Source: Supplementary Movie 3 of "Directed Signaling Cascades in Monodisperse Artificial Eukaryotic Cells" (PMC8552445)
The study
The authors use microfluidics to build cell-free artificial cells: giant lipid vesicles (GUVs) enclosing smaller liposomes (LUVs, extruded through 400 nm filters). They split a three-enzyme reaction between compartments and study how compartmentalization affects it.

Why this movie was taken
It belongs to the description of the three-compartment system, made with a two-inlet chip. Confocal fluorescence overlay, single panel. Magenta: outer GUV membrane (Atto 633-DOPE). Yellow: LUVs holding glucose oxidase, with OmpF pores. Green: LUVs holding α-glucosidase, with α-hemolysin pores. The two LUV labels are Atto 390 and NBD lipids; the paper is inconsistent about which population carries which. Horseradish peroxidase is free in the GUV lumen; the reaction product is not among the colours listed. Membranes contain PEGylated lipid. The vesicles lie on a BSA-coated coverslip. Whether the trigger sugar stachyose was added here is not stated. In a related figure the authors call bright spots detached oil droplets. The movie covers 9 min in 56 frames, so about 10 s apart (methods give 7.7 s per frame); no clock. Scale bar 100 µm.

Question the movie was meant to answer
How are the two liposome populations distributed within the GUVs, and does this, or the state of the liposomes, change over time?

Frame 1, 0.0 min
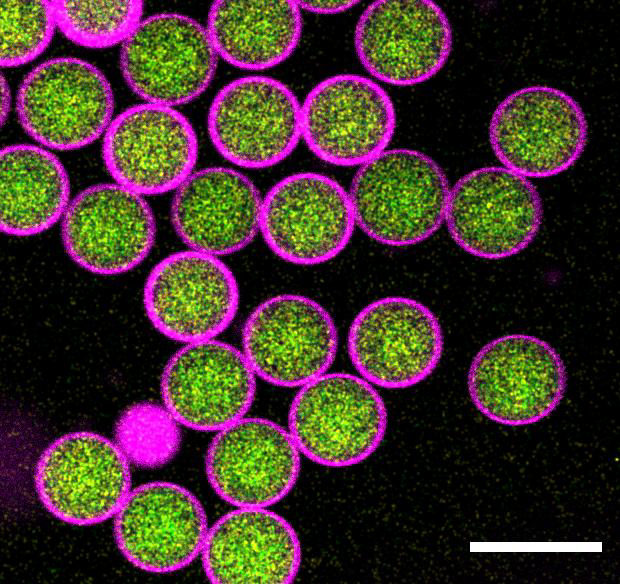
These giant vesicles are cell-free models of a eukaryotic cell: each GUV membrane, marked by Atto 633-DOPE, encloses two sets of submicron liposomes that act as organelles. By design, stachyose reaches α-glucosidase through α-hemolysin pores and is cut to release glucose. The glucose leaves and enters the other liposomes through OmpF, where glucose oxidase makes hydrogen peroxide, and horseradish peroxidase in the lumen uses that peroxide to form the final product, resorufin. The relay needs intact liposomes and open pores; how much close spacing helps is less clear, since in a glucose oxidase–peroxidase pair in solution proximity gave no gain because peroxide mixes so fast (PMC5196434). These colours show the arrangement, not the product. A companion movie of this same field, described as externally triggered, carries the resorufin signal, and at this moment none is above background.

At the start the GUVs are intact, round and nearly uniform, about 70 µm across, as expected from microfluidic production. Both liposome populations fill every lumen as an intermingled fine speckle, with no large clumps, no separation into domains and no obvious coating of the inner membrane. Individual liposomes are near or below the resolution limit, so single specks may be noise or small groups. The scarcity of signal outside argues that the liposomes are retained. Neighbouring GUVs touch without fusing, probably helped by PEGylated lipid. The one body filled with membrane dye is probably a detached oil droplet, and the thicker rims on some GUVs may reflect residual oil or a different focal height.

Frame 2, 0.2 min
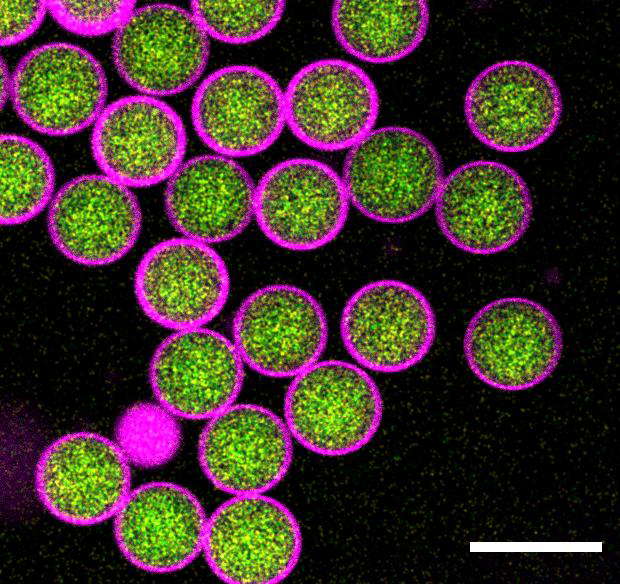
The GUVs are being carried along by bulk fluid motion over the coverslip. Adding the external trigger just before recording could have stirred the fluid, though convection would look the same. Most drift in roughly the same direction, and the most isolated one travels about 27 µm in roughly 10 s. The dye-filled body and the two GUVs beside it barely move, so they are probably stuck to the surface despite the BSA coating. Because GUVs move by different amounts, contacts change: one pair that touched has separated by about 8 µm with both membranes intact, while two GUVs in the upper centre have closed from a gap of about 4 µm to about 1 µm, nearly touching. Some contacts are therefore weak and reversible, consistent with PEG chains limiting adhesion.

Inside, both liposome populations stay dispersed and intermingled, with no liposome-filled wake behind the moving GUVs and no pile-up against one wall. The fine speckle differs between frames, but liposomes of about 400 nm should diffuse several micrometres in this time, so rearrangement and detector noise cannot be told apart. Neither liposome aggregation nor leakage is visible.

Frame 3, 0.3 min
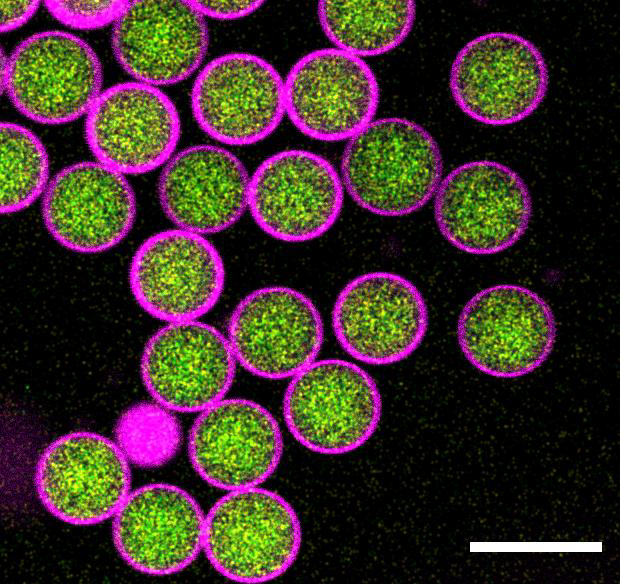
Bulk flow is still carrying the GUVs, but attachment to the coverslip or to neighbours seems to decide how far each one goes. The most isolated GUV travels another 20–25 µm or so, while the GUV just beneath it hardly moves and the gap between them widens. Such unequal motion between near neighbours suggests a local hold, probably patchy adhesion, rather than a smooth flow gradient. Brownian motion should move a vesicle this large by less than a micrometre in 10 s.

Contacts keep turning over: a GUV at the upper edge comes up against a neighbour, while a touching pair near the dye-filled body separates. Both events leave the membranes round and closed, again pointing to weak adhesion without fusion.

The two liposome populations remain mixed throughout each lumen, even in the fastest GUV. No clumps, sediment or escaping liposomes appear, so transport is not visibly disturbing the compartments.

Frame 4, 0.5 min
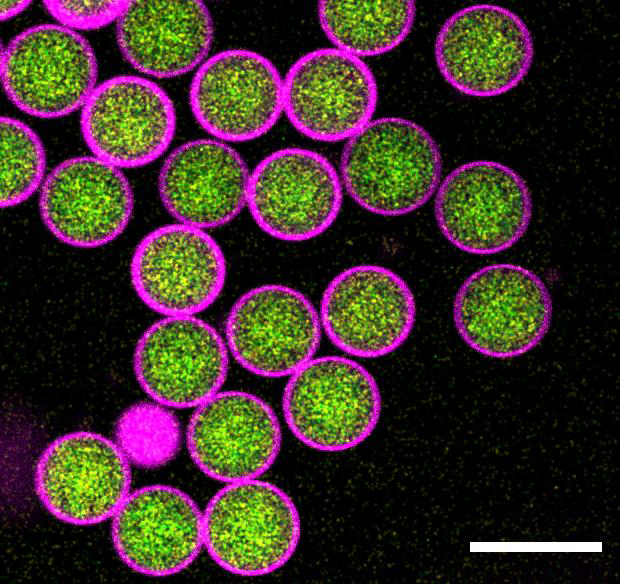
Flow is still sorting the GUVs into free and held ones, and the stationary GUV at the right edge of the group now makes the contrast clear. It does not move detectably, while the free GUV on one side travels about 24 µm away from it and the one on the other side comes about 15 µm closer, narrowing their gap from over 20 µm to under 10 µm. With the GUVs on both sides carried in much the same direction, a local hold, either to the glass or through its touching neighbour, explains this better than a lull in the flow.

Drift also remakes contacts. Two central GUVs close most of a 9 µm gap, to about 3 µm, while a touching pair near the upper edge parts by a few micrometres. Below, two GUVs already in contact move on together and stay round, with no visible flattening or fusion.

Both liposome populations remain finely intermingled in moving and held GUVs alike, without clumping or visible escape. Half a minute is still too short to judge slow aggregation.

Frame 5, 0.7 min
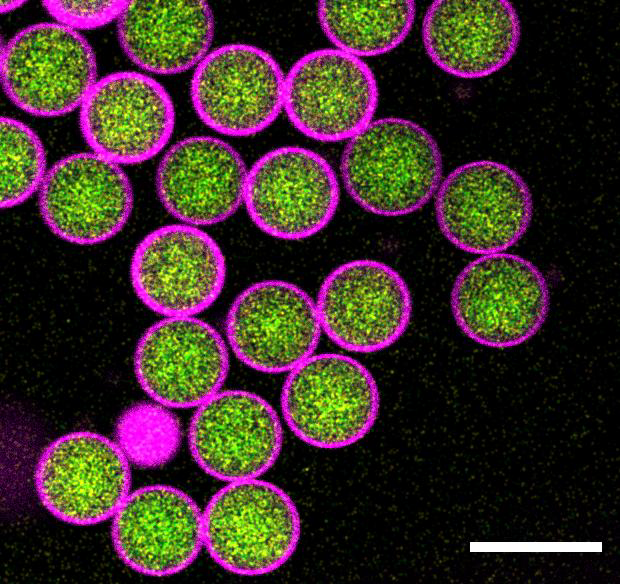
The free GUV nearest the held one has now drifted into it. It closes the remaining gap of about 8 µm and touches, while the held GUV shifts by under 1 µm. Holding its place as a neighbour arrives supports the held GUV being anchored to the glass or braced by the GUVs beside it. Both membranes stay round and separate, so the contact is not visibly adhesive so far. Flow is probably easing: the most isolated GUV covers about 16 µm, down from about 24 µm, and many grouped GUVs creep only 2–5 µm.

As the isolated GUV moves on, it leaves exposed a faint, blurred patch at its former lower edge. Two similar patches elsewhere have not moved, so this is probably lipid residue already on the coverslip rather than freshly shed liposomes, though a deposit from this GUV cannot be excluded.

Inside, both liposome populations remain finely mixed, even beside the new contact, with no sign of clumping.

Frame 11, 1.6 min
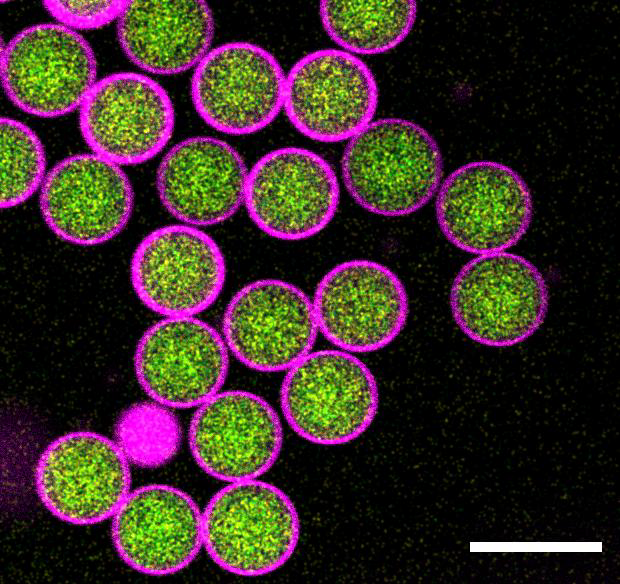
The cluster has nearly jammed, while the one free GUV is carried out of the field. That GUV keeps moving at about 16–18 µm per 10 s and is gone before 1.6 min, so the flow has eased from its first rate but not stopped. Most grouped GUVs shift by only 0–3 µm over almost a minute, which probably reflects support from neighbours and the glass more than still fluid. On its way out the free GUV comes up against an upper neighbour and is not captured, as expected for weakly adhesive PEGylated membranes. The contact formed beside the held GUV persists, but continued gentle pushing could explain that without stickiness. Three central GUVs each creep by about 2–3 µm, staying in contact.

The faint patch exposed earlier stays put after the free GUV departs, so it is fixed to the coverslip, though its origin remains open.

Both liposome populations remain dispersed and intermingled, with no visible clumping, settling to one side or escape. In the companion product recording of this field, resorufin first rises in the lumens near the end of this interval, earliest on the crowded side of the group, so the cascade is starting while the liposomes look unchanged.

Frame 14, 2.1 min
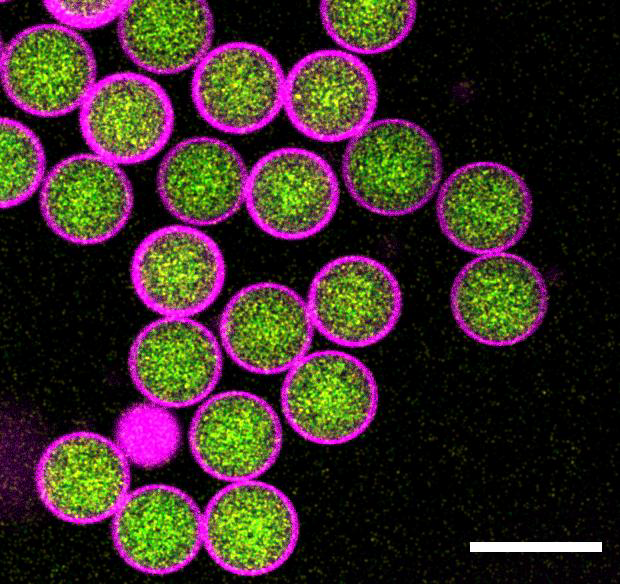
Most of the cluster is now jammed, but a few GUVs in its centre are still rearranging by sliding or rolling around their neighbours. One hardly moves and seems to act as a pivot: the GUV resting on it shifts about 3–4 µm along its edge, and the next one out swings about 6 µm around that GUV, both contacts persisting. A third, above the dye-filled body, slips about 4 µm sideways around its upper neighbour, keeping that contact while a gap of about 2 µm opens at its lower one. The membranes stay round and separate, as expected if PEG chains keep contacts weak and lubricated. Residual flow probably drives this, since the shifts are largely in one direction and too large for Brownian motion. Contact alone therefore does not lock GUVs in place, which favours local anchorage to the glass for the pivot.

Both liposome populations remain finely intermingled, with no visible clumping or escape in shifting or stationary GUVs. The companion product recording shows resorufin rising, brighter on average in the lumens than in the fluid between GUVs, as expected if peroxidase in the lumen makes it.

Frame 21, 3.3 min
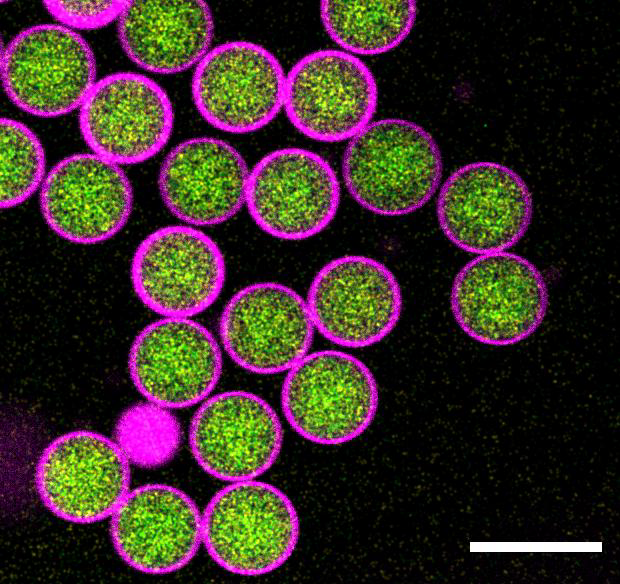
The GUV cluster has come to rest. Over about 70 s nearly every vesicle shifts by less than 1 µm, and the largest move is only about 1 µm. The central GUVs that were sliding around their neighbours have stopped although open space remains beside them, so crowding alone does not explain the arrest. Residual flow has probably faded, though stronger adhesion to the glass could also hold them, and no free GUV remains in view to separate the two. Contacts persist between round, separate membranes, with no sign of fusion, bursting or swelling. Instead the GUVs have begun to narrow together, by roughly 1% of diameter since 2.1 min, while the dye-filled body keeps its size; slight water loss could do this, for example if the added trigger makes the outside more concentrated.

Both liposome populations still fill the lumens as a fine, mixed speckle. Freely diffusing 400 nm liposomes would spread roughly 15 µm in this time and meet often, so the absence of visible clumps supports colloidal stability, probably from PEGylated lipid. This optical section shows no obvious depletion from settling, but small clusters would go unresolved. The companion product recording shows resorufin roughly doubled in the lumens and spreading into the fluid outside.

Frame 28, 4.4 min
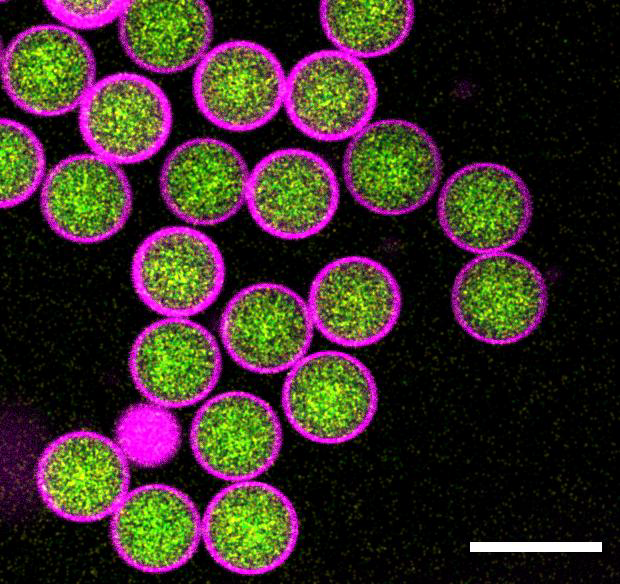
The cluster stays at rest, apart from one GUV at the upper edge that creeps about 2–3 µm toward the neighbour below it and closes the narrow gap between them. Its neighbours move by no more than about 1 µm. A vesicle this size should diffuse only about 1 µm in 70 s, and less near glass, so weak residual flow probably carries it, though a chance Brownian excursion is possible. It is therefore not firmly anchored. Its membrane stays round at the new contact, with no sign of fusion.

The GUVs go on narrowing slowly, by a little under 1% in this interval, while the dye-filled body does not. The same GUVs keep their thicker membrane-dye rims, so any residual oil there is not visibly draining or detaching; slow water loss is the likelier cause.

Both liposome populations remain intermingled through each lumen. Their signal falls toward the GUV membrane to about half its central value, just as it did at the start, which argues against strong adsorption there, although curvature and optics could dim the edge. No visible clumping, demixing or leakage has developed by 4.4 min, while the companion recording shows resorufin still accumulating in the same GUVs.

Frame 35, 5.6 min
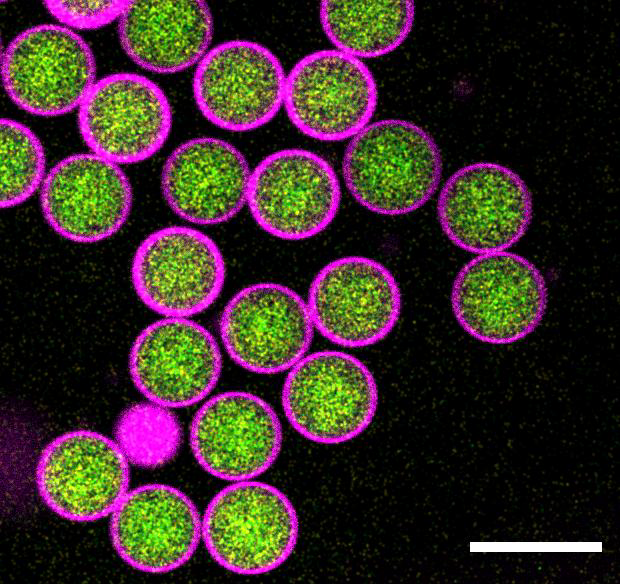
The preparation is essentially at rest: nearly every GUV holds its place to within about 0.5 µm over 70 s. The exception is a touching pair in the upper centre, which shifts together by only about 1–1.5 µm with its contact intact. Brownian motion or a trace of flow could each produce so small a step. The pair moving as a unit hints at some cohesion, but a shared push would look the same. The GUV that crept at the upper edge has stopped against its neighbour, and both membranes remain separate. Diameters keep slipping, now roughly 3% below their early value, and one touching pair at the bottom of the group has parted by 1–2 µm as its members narrow.

Both liposome populations stay finely mixed, with no clump persisting or growing. The GUVs differ in brightness, but most of that follows their place in the field, dimming smoothly away from the dye-filled body, so uneven illumination or detection explains it better than uneven loading. The larger vesicle at the right of the upper group still has the lowest share of glucose oxidase liposome signal, which might reflect loading. GUVs keep their own balance through touching contacts, giving no sign of liposome exchange, as expected for sealed membranes.

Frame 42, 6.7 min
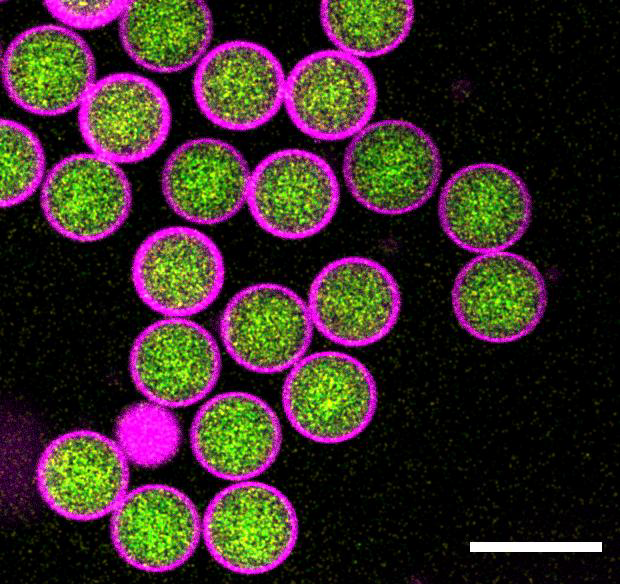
The preparation stays at rest, with nearly every GUV holding position to within about 0.5 µm over 70 s. The touching pair that shifted earlier has not moved further, so a steady flow is unlikely to have carried it. A freely suspended vesicle this size should wander about 1 µm in this time, and less near glass, so drag from the coverslip could explain the stillness as well as adhesion. The GUVs meanwhile narrow by a further half percent or so while their centres stay put, which slowly loosens several contacts, as expected if the glass holds them more firmly than their neighbours do.

The dye-filled body keeps its size and remains against the GUV above it without visible merging or spreading over its membrane. If it is an oil droplet, a lipid coat on its surface probably keeps the two apart.

Both liposome populations remain mixed through each lumen. Brighter specks change from frame to frame, and none persists or grows, so they give no evidence of aggregation. By 6.7 min neither demixing nor leakage is visible, extending the evidence for stability at this resolution. In the companion recording resorufin is rising more slowly, and the lumens are only a little brighter than the fluid around them.

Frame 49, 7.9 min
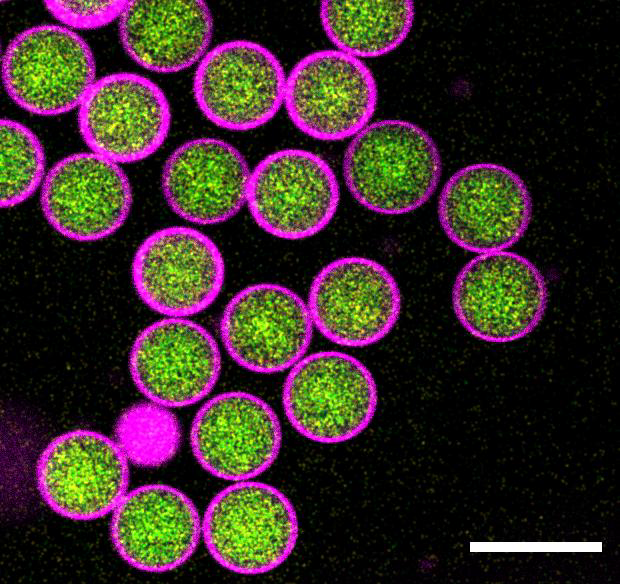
The GUVs stay at rest, nearly all holding position to within about 0.5 µm over 70 s, while their diameters fall by nearly another half percent. The fluid may not be equally still: a faint body carrying membrane dye, probably lipid or oil debris below the cluster, creeps roughly 10–15 µm toward the GUVs. Two other faint patches stay put, so the whole field is not shifting. Slow local flow could explain that drift, although a small particle can also wander by diffusion. If it is flow, the stationary GUVs are more likely held by the glass than simply lying in still fluid, which weakens my earlier suggestion that flow had faded.

By 7.9 min, a freely diffusing 400 nm liposome could have wandered some 40–50 µm, a large part of the lumen's width. The two populations should therefore be near their equilibrium distribution, and they remain intermingled without domains, visible clumps or escape. This suggests that mixing is the stable state, not just a leftover from encapsulation.

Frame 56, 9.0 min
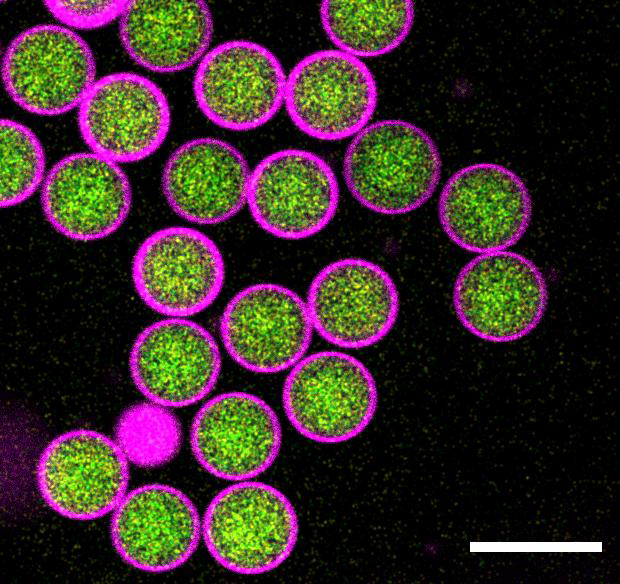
The GUVs end the movie essentially at rest, with one small adjustment in the centre. A GUV there creeps about 1.7 µm, almost all of it around 8.5 min, and closes the narrow gap that had opened beside its neighbour, both membranes staying round and separate. Meanwhile, the faint membrane-dye body below the cluster travels another 12 µm or so in much the same direction. Such persistent, steady drift favours slow flow over diffusion and strengthens the case that contact with the glass or neighbours holds most GUVs. The creeping GUV moves almost against that direction, so thermal motion or weak attraction to its neighbour may explain its step better.

The GUVs finish roughly 4% narrower than at 0.5 min, about 12% less volume if they stay spherical, and the dye-filled body has not shrunk to match. Water loss to a more concentrated medium is probable, though a small focus change cannot be fully excluded.

Both liposome populations finish as they began: intermingled throughout each lumen, with no visible large clumps, domains, wall coating or escape over 9 min. The companion recording of these same GUVs shows resorufin near its plateau, inside and outside, so the mixed arrangement persists while product forms. The lipid labels themselves cannot show whether every liposome keeps its enzyme or open pores, and small aggregates remain unresolved.

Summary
Each GUV models a eukaryotic cell, with two liposome populations as organelles. By design, α-glucosidase liposomes release glucose, which glucose oxidase liposomes convert to peroxide for horseradish peroxidase in the lumen. This movie's colours show the architecture. A companion movie of the same field, described as externally triggered, shows the product, resorufin, rising from about 1.5 min and slowing toward a plateau, so the arrangement was being watched while product formed.

From 0.0 to about 0.7 min, bulk flow carried free GUVs past held ones, making and breaking contacts without visible fusion. One free GUV came against the held one by 0.7 min, and another left the field before 1.6 min. A few central GUVs still slid around neighbours at 2.1 min. From 3.3 min the cluster was nearly still, probably held by glass or neighbours while slow flow continued. Both liposome populations stayed finely mixed throughout.

After about 1.6 min the GUVs narrowed slowly and together, reaching roughly 4% by 9.0 min, while the dye-filled body kept its size. They stayed round, without visible bursting, and several contacts loosened into gaps of 1–3 µm.

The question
The movie answers this partly. At the resolution shown, both liposome populations fill every lumen and intermingle, without domains, large clumps or obvious wall coating. The distribution looks the same from start to end, in moving and resting GUVs alike. By 7.9 min freely diffusing liposomes could have crossed much of a lumen, so stable mixing is likely. Retention also looks good, with no rise in liposome signal outside.

The state of individual liposomes remains unresolved. They lie near or below the resolution limit, and noise could hide even clumps several micrometres wide. One optical section could miss sediment, and lipid dyes cannot report enzyme leakage or pore function. The companion product signal fits working enzymes and pores, but without a pore-free control it does not prove the intended route.

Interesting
First, GUV sections shrink, for example from about 71 to 69 µm beside the dye-filled body, or about 12% less volume overall. The narrowing begins about when resorufin first appears, so water loss to an added, more concentrated trigger solution is a plausible cause; evaporation is another. Moderately confident in the narrowing, less in the cause, because focus may drift, although the dye-filled body's constant size argues against that. Test with z-stacks, a sealed chamber and iso-osmotic trigger.

Second, in the companion recording resorufin rises earlier on the crowded side and spreads into the fluid between GUVs. The product probably crosses the membranes, and the trigger may arrive from that side, but leaked peroxidase or product drifting in from GUVs outside the field could also contribute. Moderately confident in the pattern, low in the cause. Test with GUVs lacking peroxidase and with product added outside.

Third, GUV brightness mostly follows position in the field, so it is poor evidence for uneven loading; only the large vesicle in the upper right, lowest in glucose oxidase liposome signal, hints at it. Low confidence. Test by flat-field correction and counting liposomes in z-stacks.

